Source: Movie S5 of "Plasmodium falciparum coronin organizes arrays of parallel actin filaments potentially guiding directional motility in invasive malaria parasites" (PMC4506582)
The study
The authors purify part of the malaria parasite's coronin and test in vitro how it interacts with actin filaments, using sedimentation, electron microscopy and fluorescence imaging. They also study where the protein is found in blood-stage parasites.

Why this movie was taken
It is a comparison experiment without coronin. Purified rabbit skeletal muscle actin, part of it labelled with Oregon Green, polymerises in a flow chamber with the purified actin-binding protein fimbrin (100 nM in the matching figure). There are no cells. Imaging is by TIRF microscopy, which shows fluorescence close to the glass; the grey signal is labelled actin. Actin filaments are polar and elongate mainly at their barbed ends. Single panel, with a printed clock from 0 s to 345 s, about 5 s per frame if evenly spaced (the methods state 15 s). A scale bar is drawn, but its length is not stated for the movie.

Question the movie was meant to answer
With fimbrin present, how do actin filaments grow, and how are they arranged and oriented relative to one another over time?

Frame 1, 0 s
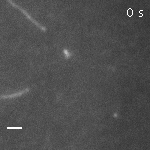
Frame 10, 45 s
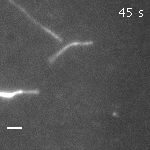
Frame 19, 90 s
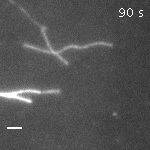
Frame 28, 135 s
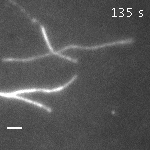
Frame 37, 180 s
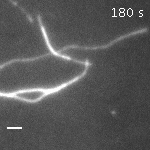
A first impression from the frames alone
The central polymer looks like a bipolar unit with fast-growing ends pointing outward from a short common origin. Both ends of the short body move outward at about the pace of single free tips elsewhere, although one filament should have only one fast end. A short brighter spot lies on it at 50-70 s. If two filaments grow away from each other, their overlap should stay short and fixed, which fits. It could come from two seeds held antiparallel by fimbrin, an antiparallel nucleus, or chance adhesion of two filaments. Antiparallel actin dimers are known in early polymerisation, and whether fimbrin stabilises such an origin would be worth knowing.

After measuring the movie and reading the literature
One actin polymer grows fast at both ends
In a movie of purified actin with the cross-linker fimbrin, one newly formed polymer (the only one that could be counted) grows outward at single-tip speed from both ends, as two actin filaments joined back to back would; what joined them was not tested.

An actin filament has one fast end, the barbed end, and one slow, pointed end. A polymer that lengthens rapidly at both ends should contain two filaments facing opposite ways. Three tests of how this arises cannot be run here: labelling the polarity of each arm, labelling fimbrin, and counting newborn bodies in full fields with fimbrin. The claim is therefore about one body, 1 of 1 countable in this crop.

I traced it until it left the frame. Measured from a fixed mark its left and right arms grow at 0.476 and 0.452 px/s; a second mark gives 0.452 and 0.440. A single tip in the same field runs at 0.45-0.52 px/s, depending on whether a trace jump is included. Both ends thus grow at single-tip speed.

A filament sliding through its contacts could imitate this, so I used age as a separate test. Late in the movie the polymer is dimmest near its middle and brightens toward both tips; a straight gradient explains almost nothing. That is expected if both ends are the newest parts. Early on the picture is less clean: in frames 7-8 the middle is brighter than the ends, and total growth is slower in frames 1-4.

The first reader took the bright spot for the overlap of the two filaments. It becomes distinct only at frame 10, and it sits 8 px from the age minimum and 6.5-9.8 px from the midpoint. I favour an adhesion or bound object. But a faint spot may be present earlier, and if one filament formed first and the other joined later, the spot could still be the joint. There is no local doubling at the midpoint in frames 4-8, though a short overlap at birth or a long faint one is not ruled out.

In actin alone, 0 of 27 isolated filaments lengthened at a two-ended rate. The tracker found 9 of 13 synthetic ones, so perhaps up to 14% could be missed, and one fimbrin example does not show a difference. Movie S6 offers only a related case: an outward-growing pair on an older filament, at 0.457 and 0.385 px/s, where the left end may simply have restarted.

The authors state that antiparallel bundles grow in both directions and show S6 as the example; this body lies unmarked in their Fig. 5d. Two-way growth from a common origin is also published for SPIN90 dimers with Arp2/3. What is left is one measured, unremarked case of a known kind; a role for fimbrin in making it is untested.

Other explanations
(a) One filament with one fast end, sliding so that both ends seem to advance: disfavoured, since arms lengthen from a fixed mark and both tips are newest; 0.05. 
(b) Sequential joining: a left-growing filament formed first and a second, right-growing one joined or started at the bright spot. Extrapolating the arms back to the spot gives starts about 36 s apart (about -26 s and +10 s, from a check rates). For: slow total growth in frames 1-4 and the possible faint early spot near the right end. Against: age minimum left of the spot and no brightness step to its right. Still live; about 0.3. It is also two opposed filaments, so the main claim stands. 
(c) Origin near the midpoint, with the spot an adhesion or bound object: about 0.6; favoured by the spot's sharp rise at frame 10 and its fixed place on the glass, but not proven. 
(d) Long antiparallel overlap: no local doubling at the midpoint in frames 4-8 (excess at most 0.34 px), while the same kind of measure reports about 3 px at the visible spot. Its flanks were 4-9 px away, so an overlap longer than about 6 px could hide; the middle is up to about 1.3 times the ends in frames 7-8, not double. A short overlap in frames 1-2 is not excluded. 
(e) Ordinary actin-alone behaviour: not excluded. 0 of 27 allows up to about 14% two-ended after allowing for 9/13 recovery; 1 of 1 with fimbrin in a chosen crop does not differ from that reliably.

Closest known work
Nearest, opened: PMC4506582, the source, which shows fimbrin antiparallel growth in both directions along an older filament; this free newborn body is not described there. PMC12618257 (opened): SPIN90 dimers with Arp2/3 start two opposed filaments, and TIRF shows growth from both ends of seeds; same geometry, but those proteins are not in this mix. PMC6557641, PMC5404920 (opened by keyword only): fimbrin TIRF; passages returned show no such origin. PMC9478642 (abstract opening only): T-plastin cross-links actin bidirectionally. Antiparallel actin dimers are recalled, not retrieved. Left as new: one measured free two-ended body with fimbrin present.

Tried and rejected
Bright spot as the certain origin: disfavoured, not excluded. Overlap at birth: body too short and reorienting between frames 2 and 3. Frequency with against without fimbrin: not testable. S6 as a clean repeat: rejected, because the outward left end may be the older filament's own barbed end restarting, the left trace jumps at frame 21, and the thresholded right edge nearly stalls (42.9 to 37.8 px, frames 21-29; probably caught on a brighter point), so only frames 5-19 were used. S1 filter: 32 tracks, 27 kept; four at 0.75-0.82 px/s are above the main group but below the two-ended 1.2; the synthetic control lost 4 of 13 two-ended filaments.

